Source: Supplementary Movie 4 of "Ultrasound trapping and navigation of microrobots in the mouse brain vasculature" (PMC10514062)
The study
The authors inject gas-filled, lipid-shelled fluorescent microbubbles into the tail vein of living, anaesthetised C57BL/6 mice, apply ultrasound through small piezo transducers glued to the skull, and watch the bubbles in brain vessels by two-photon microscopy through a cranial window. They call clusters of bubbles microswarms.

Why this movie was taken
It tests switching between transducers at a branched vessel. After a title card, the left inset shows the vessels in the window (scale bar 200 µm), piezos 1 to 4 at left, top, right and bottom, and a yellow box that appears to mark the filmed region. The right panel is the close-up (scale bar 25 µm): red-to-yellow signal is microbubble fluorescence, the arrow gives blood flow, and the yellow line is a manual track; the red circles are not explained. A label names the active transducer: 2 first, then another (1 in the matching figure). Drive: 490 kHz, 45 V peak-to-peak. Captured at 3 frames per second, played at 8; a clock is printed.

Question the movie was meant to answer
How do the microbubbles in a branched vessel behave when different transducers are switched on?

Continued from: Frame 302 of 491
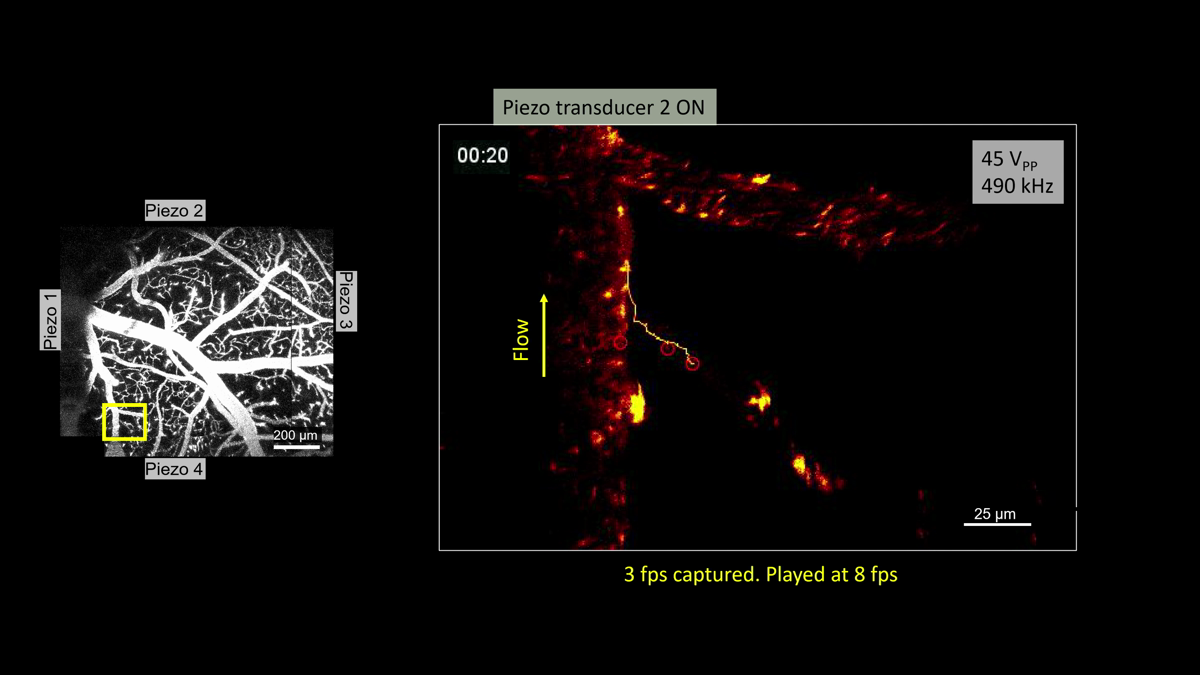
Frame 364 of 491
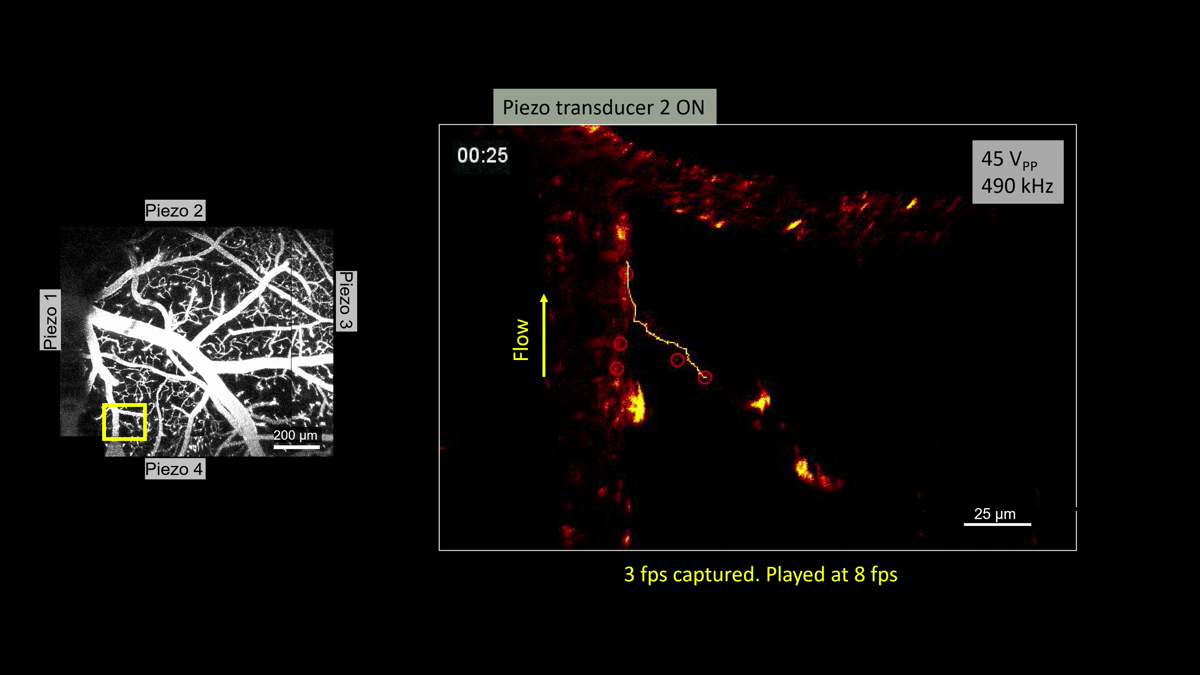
The pair in the small branch is slowing, probably because drive and resistance are nearly balanced for these two objects. The leader advances about 7 µm outward by 23–24 s, then stops, still some 20 µm short of the fixed capillary body. The follower covers 5–6 µm and halts near 24 s, their gap now about 13 µm. Bubbles beyond the fixed body meanwhile keep creeping outward at about a quarter of a micrometre per second, so the capillary as a whole has not stopped. Local wall contact, a tight fit or a passing cell could hold the pair, and weakened acoustic forcing would look alike.

Along the trunk's side-vessel wall, marks recur in almost every capture between the branch mouth and the large body, often two about 10 µm apart. They do not advance steadily: from 24 to 25 s one mark stays within about 3 µm of the same place while others appear and vanish around it. Bubbles pausing in slow flow just beside the large body would give this, so the marks do not demonstrate upstream travel.

Trunk bubbles are sparser by 25 s, and no large swarm forms. The large body holds, and side-vessel streaks keep turning over.

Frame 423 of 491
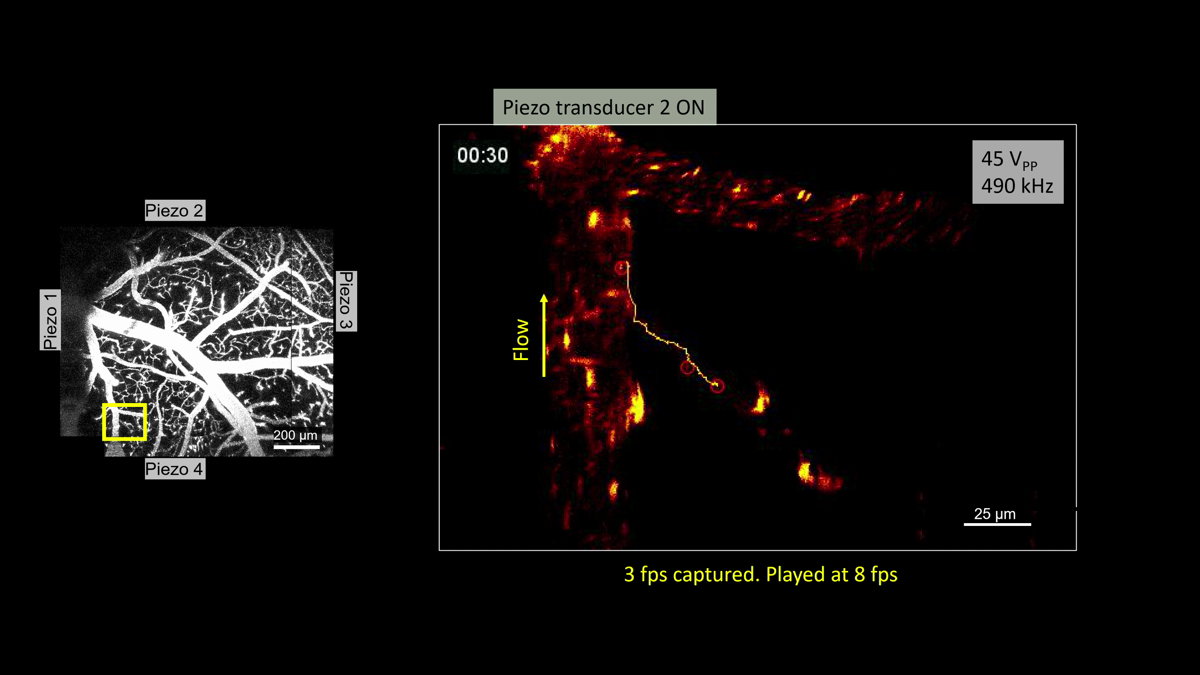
Both objects in the small branch have resumed creeping. The leader gains about 5 µm, mostly by 27 s, while the follower advances about 4–5 µm, and the bubbles beyond the fixed capillary body continue outward by 2–3 µm. This shared motion still fits either slow drainage or acoustic drive; the leader remains about 16–17 µm from the fixed body.

Along the trunk's side-vessel wall, bubbles appear in brief, separate showings. At 28 s several marked positions line up near the branch mouth and just upstream. At 29 s a narrow fluorescent band hugs the wall below the junction; it is weaker in the next two captures, and a thicker one then appears nearer the branch mouth before dispersing by 30 s. The gap argues for separate arrivals of bubbles in the slow layer beside the endothelium, with no sign of one captured group growing along the wall. Dense fluorescence then appears at the junction.

No third mark enters the branch, so entry is uncommon. Bright groups now also occupy the trunk's opposite half, weakening the case for a sustained sideways push.

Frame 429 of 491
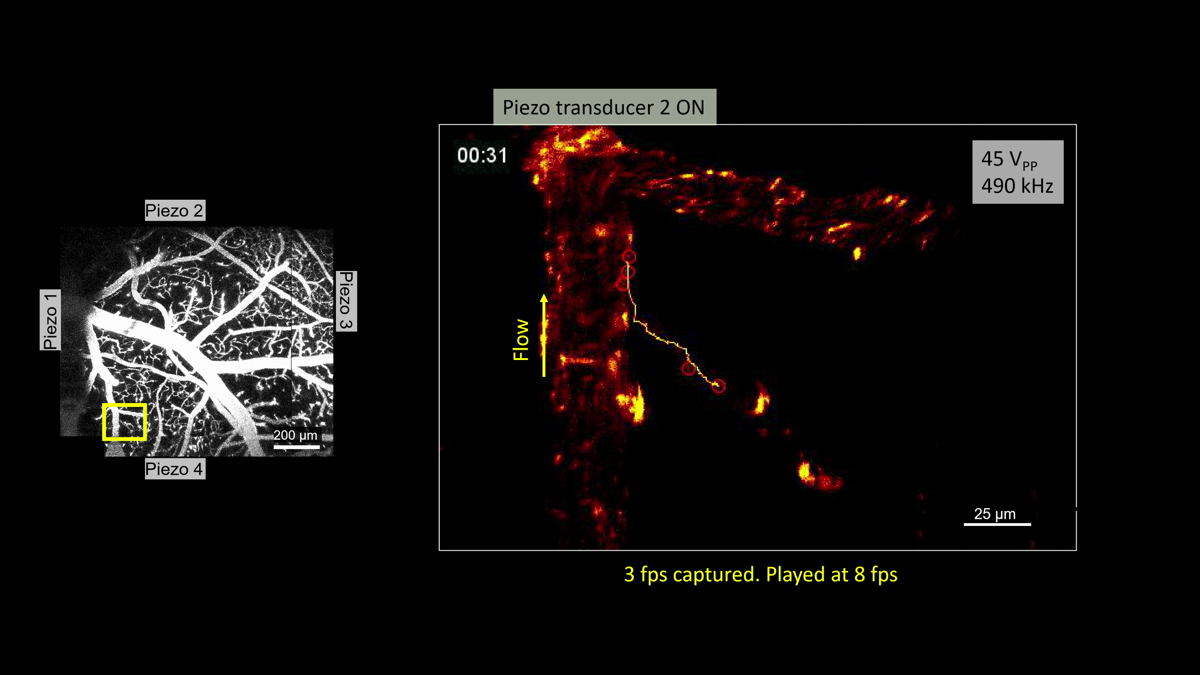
The trunk's near-wall bubbles remain transient under transducer 2, and the small branch has gained no new entrant. At 31 s, marked positions appear first below the junction, at the branch mouth and just upstream of it. Within a fraction of a second, the upstream ones are gone and three lie within about 10 µm of each other on the wall below the junction. The nearest to the junction could be one bubble shifted about 4 µm upstream, but the others cannot be linked, so capture followed by shear loss remains a guess.

Bright fluorescence now edges the opposite trunk wall as well. Slow flow along both walls would hold bubbles on either side, which argues further against a purely one-sided push. The junction stays densely loaded, consistent with bubbles slowing or mixing where the vessels meet.

The branch pair is essentially stationary, again reflecting weak or balanced drive. Side-vessel streaks keep turning over and the large body holds, so bulk circulation continues.

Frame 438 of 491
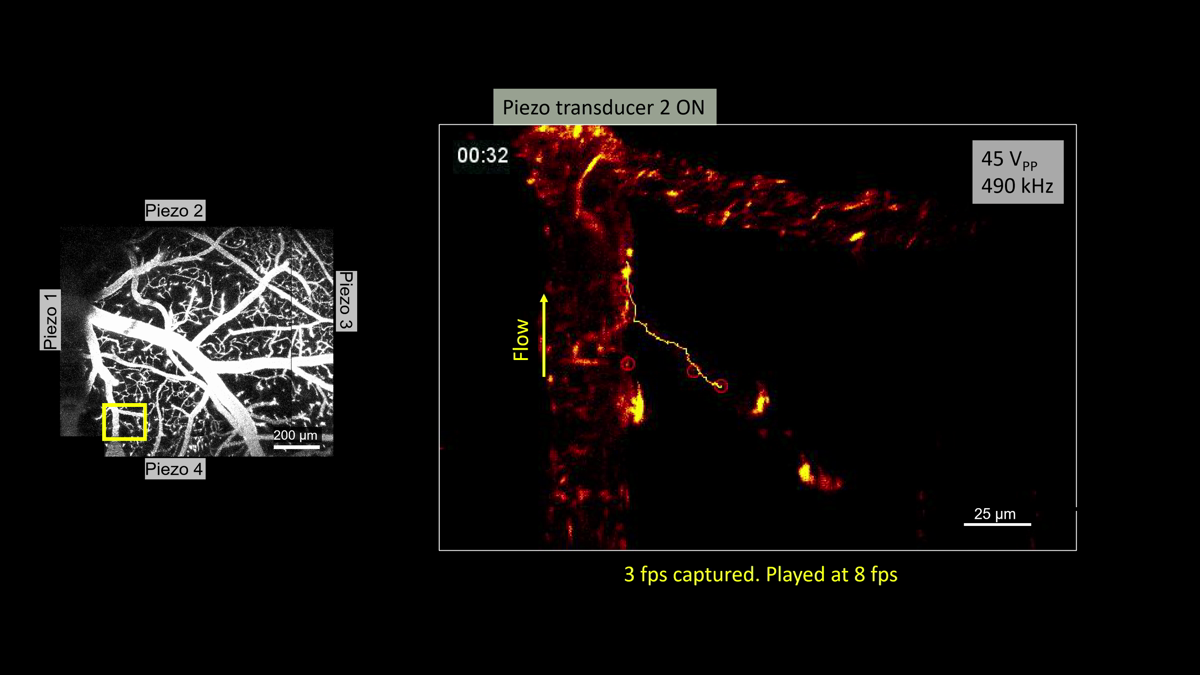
Transducer 2 remains on, and bubbles again collect at the trunk's side-vessel wall for only a moment. A bright elongated clump appears below the junction and is lost by the next capture; by 32 s, several spots and a thin streak line about 25 µm of wall down to the branch mouth. Repeated appearance at this wall fits capture in slow flow, with shear removing each group, though fresh delivery remains possible.

The lowest mark on this wall steps roughly 8 µm upstream within a second, if it is one bubble, as acoustic drive against slow flow would produce. Another mark reaches the branch mouth and vanishes without entering.

The branch pair creeps only 1–2 µm outward. A bar of fluorescence across the trunk, near the branch, stays in place, so it may be bubbles held in a crossing capillary or on the trunk wall. At the junction, a long curved streak probably marks bubbles drawn out along a streamline, showing brisk flow around the corner without saying which way it runs.

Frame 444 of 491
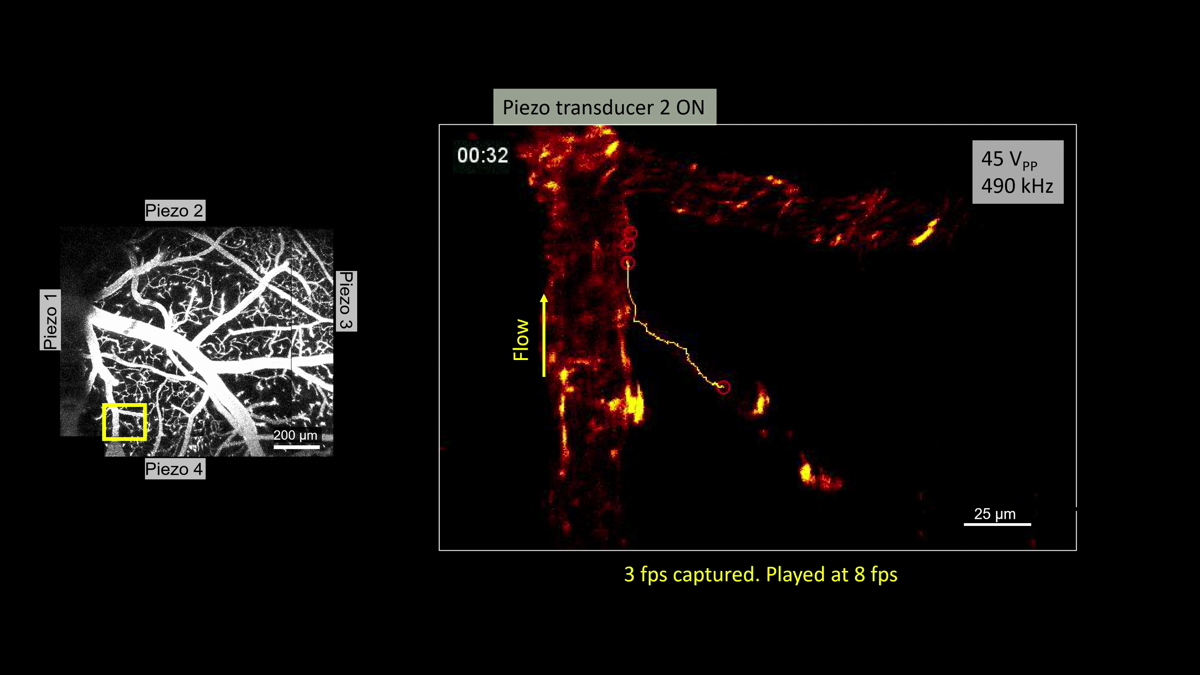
Flow again clears the trunk's side-vessel wall within a fraction of a second, and the bubbles there do not build into a swarm. The bright spots below the junction fade by the next capture. A thin streak about 15 µm long then lies along the same wall between the branch mouth and the large body, while a broken band of about 40 µm runs near the opposite wall farther upstream. Slow flow along both walls would hold bubbles this way, but fresh delivery from upstream would look the same.

The large body stays fixed, with extra fluorescence on its lumen side in both later captures, perhaps bubbles slowing against it or attracted to it.

The mark that seemed to step upstream is gone, so its travel was at best brief. Three marks again sit within about 11 µm below the junction, making this a recurrent detection site. In the branch, the leader barely moves and the follower's mark disappears, more likely a lost detection than an exit.

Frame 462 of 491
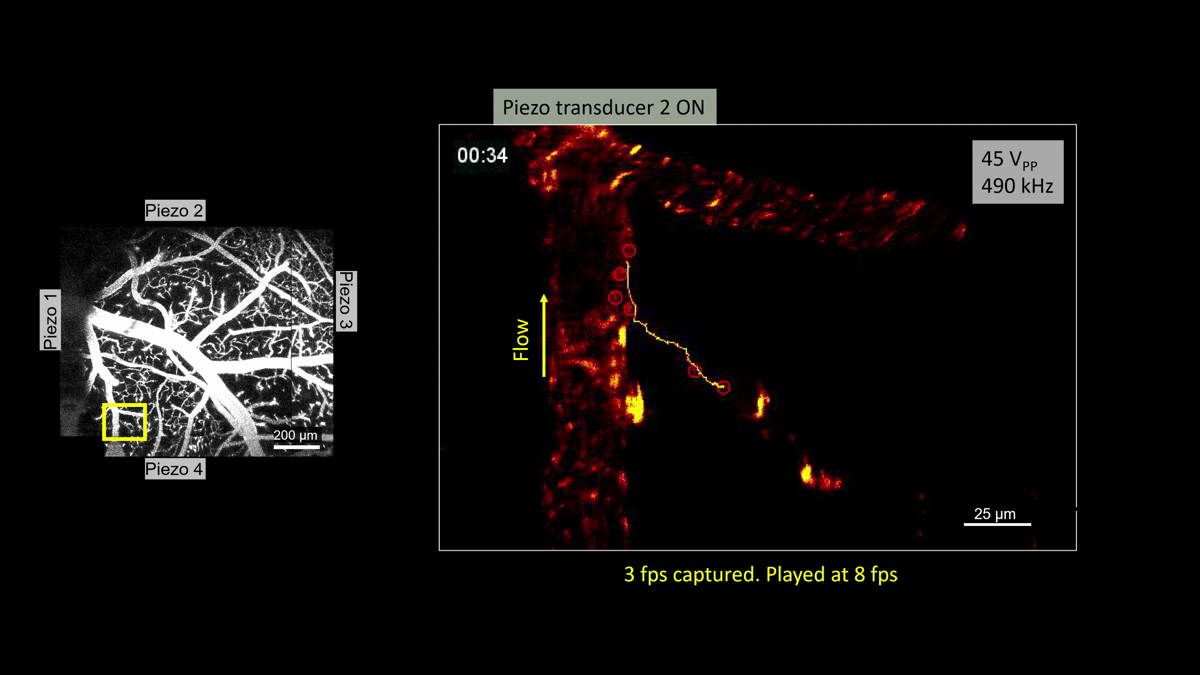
The branch pair has stalled under transducer 2, while the trunk's side-vessel wall still catches bubbles only briefly. Over about 2 s neither object in the branch advances measurably. The follower's mark returns at its old place about 13 µm behind the leader, confirming a lost detection rather than an exit. Bubbles beyond the fixed capillary body creep on by 1–2 µm meanwhile, so the pair is probably held by local resistance or a nearly balanced drive, and the capillary itself is not blocked.

On the trunk wall below the junction, a clump about 8 µm long appears, is gone a third of a second later, and another follows. By 34 s the bright group lies just upstream of the branch mouth instead. One clump driven against flow could do this, but separate arrivals fit equally well. A mark near the mouth stays within a few micrometres for about 1 s without entering, suggesting that slow flow there can hold a bubble briefly.

The opposite-wall band has dispersed, and the extra fluorescence beside the large body comes and goes, so the body is not steadily recruiting bubbles.

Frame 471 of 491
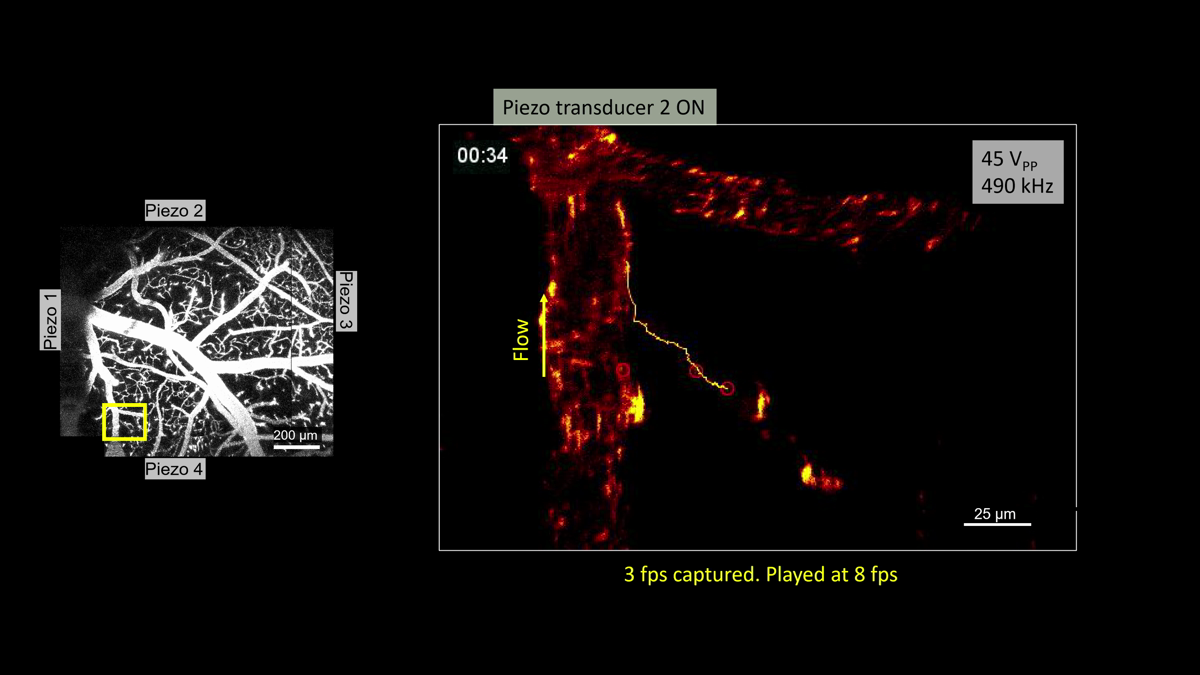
Flow again clears the clump just upstream of the branch mouth, gone by the next capture, while new bubbles line the trunk's side-vessel wall nearer the junction. They first appear as a short streak, then as separate spots, and finally as a narrow line about 20 µm long ending below the corner. Bubbles spread thinly in slow near-wall flow would look like this, but the opposite wall also carries bright spots, so acoustic capture remains indistinguishable from ordinary slow transport along both walls.

Bubbles fill the junction densely for one capture, then thin, which fits a batch being swept through rather than a growing swarm. Trunk-wall marks between the large body and the branch mouth change number from capture to capture, so no bubble's upstream travel can be followed.

In the branch, the leader creeps little more than 1 µm outward and the follower hardly moves, so near-stall continues. Transducer 2 remains on, leaving redirection by another transducer still untested.

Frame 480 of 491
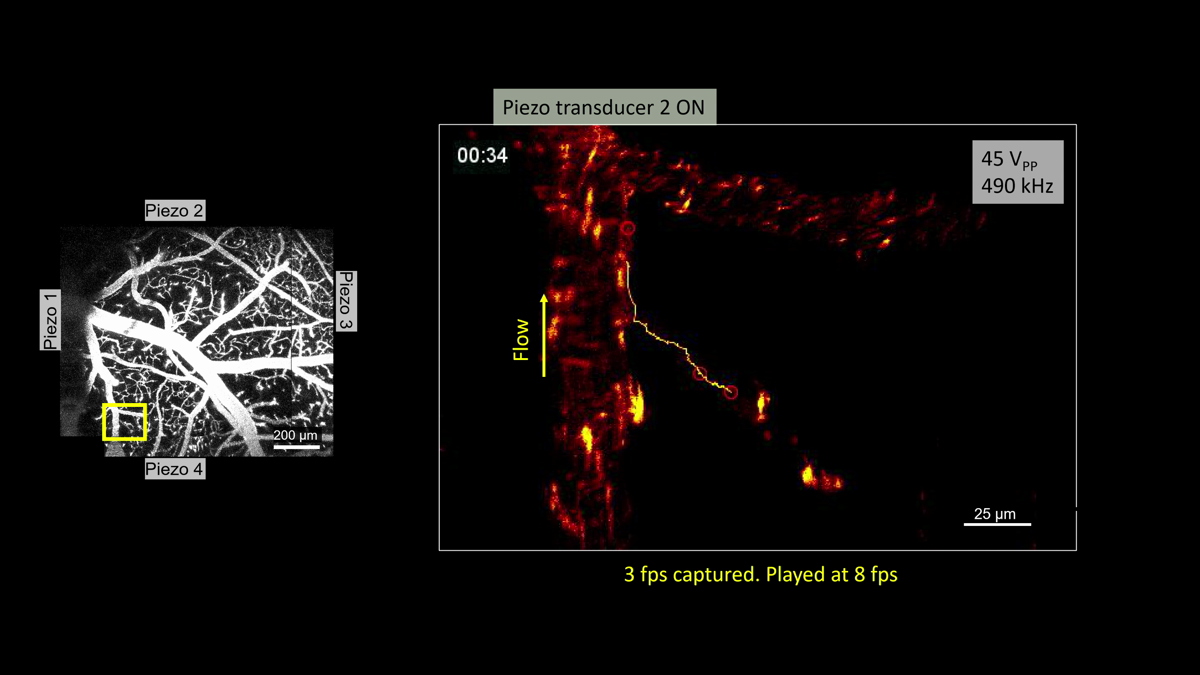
Both objects in the small branch start creeping outward again, so their stall was reversible. Leader and follower each gain 2–3 µm in under a second, mostly in the latter part, with their gap almost unchanged. A shared, intermittent drive fits this, either fluctuating plasma flow through a resistant branch or acoustic force barely exceeding resistance.

The trunk's side-vessel wall still exchanges its bubbles within a fraction of a second under transducer 2. A short streak below the junction is replaced by a compact clump about 8 µm long near the corner, then by separate spots closer to the branch mouth. The changing marks would require jumps well above the tracked object's 6 µm/s, so separate arrivals are more likely than one bubble moving upstream.

Clumps in the lumen near the junction and upstream of the large body could be drawn together acoustically or simply arrive aggregated. The body and crossing bar stay held, and no other transducer has been tested.

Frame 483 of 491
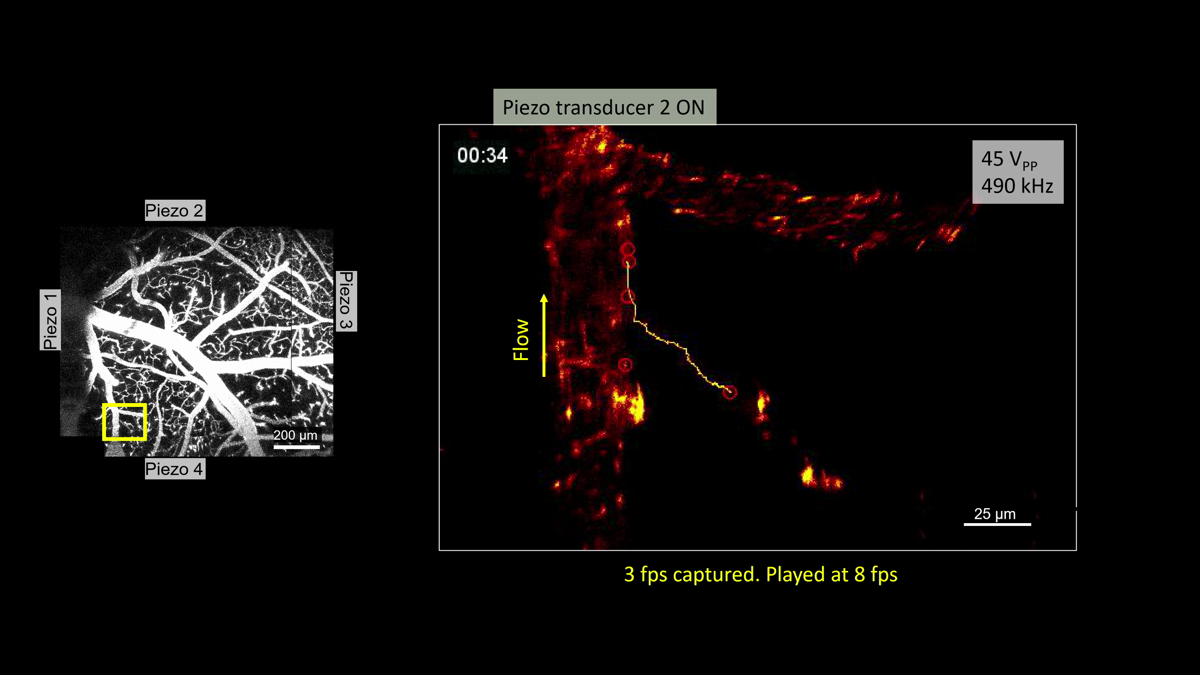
Blood clears the trunk's visible clumps again within one capture interval, about a third of a second, so transducer 2 has not held them together. The bright groups in the lumen near the junction and along the side-vessel wall give way to dim, diffuse fluorescence, and the clump upstream of the large body is gone. New fluorescence now touches that body's lumen side. The missing clump may have been swept there, or fresh bubbles may have slowed against the body, but earlier patches at this spot did not last.

Four marks now dot the side-vessel wall, three between the junction and the branch mouth and one just downstream of the body. Little bright signal lies beneath most of them, so they suggest faint, perhaps single bubbles in slow near-wall flow rather than a swarm. None can be linked to the single earlier mark.

In the branch, the leader holds still and the follower's mark drops out, probably another lost detection. The crossing bar and the fixed capillary body stay in place; the creep of the bubbles beyond that body is too slow to show in one capture.

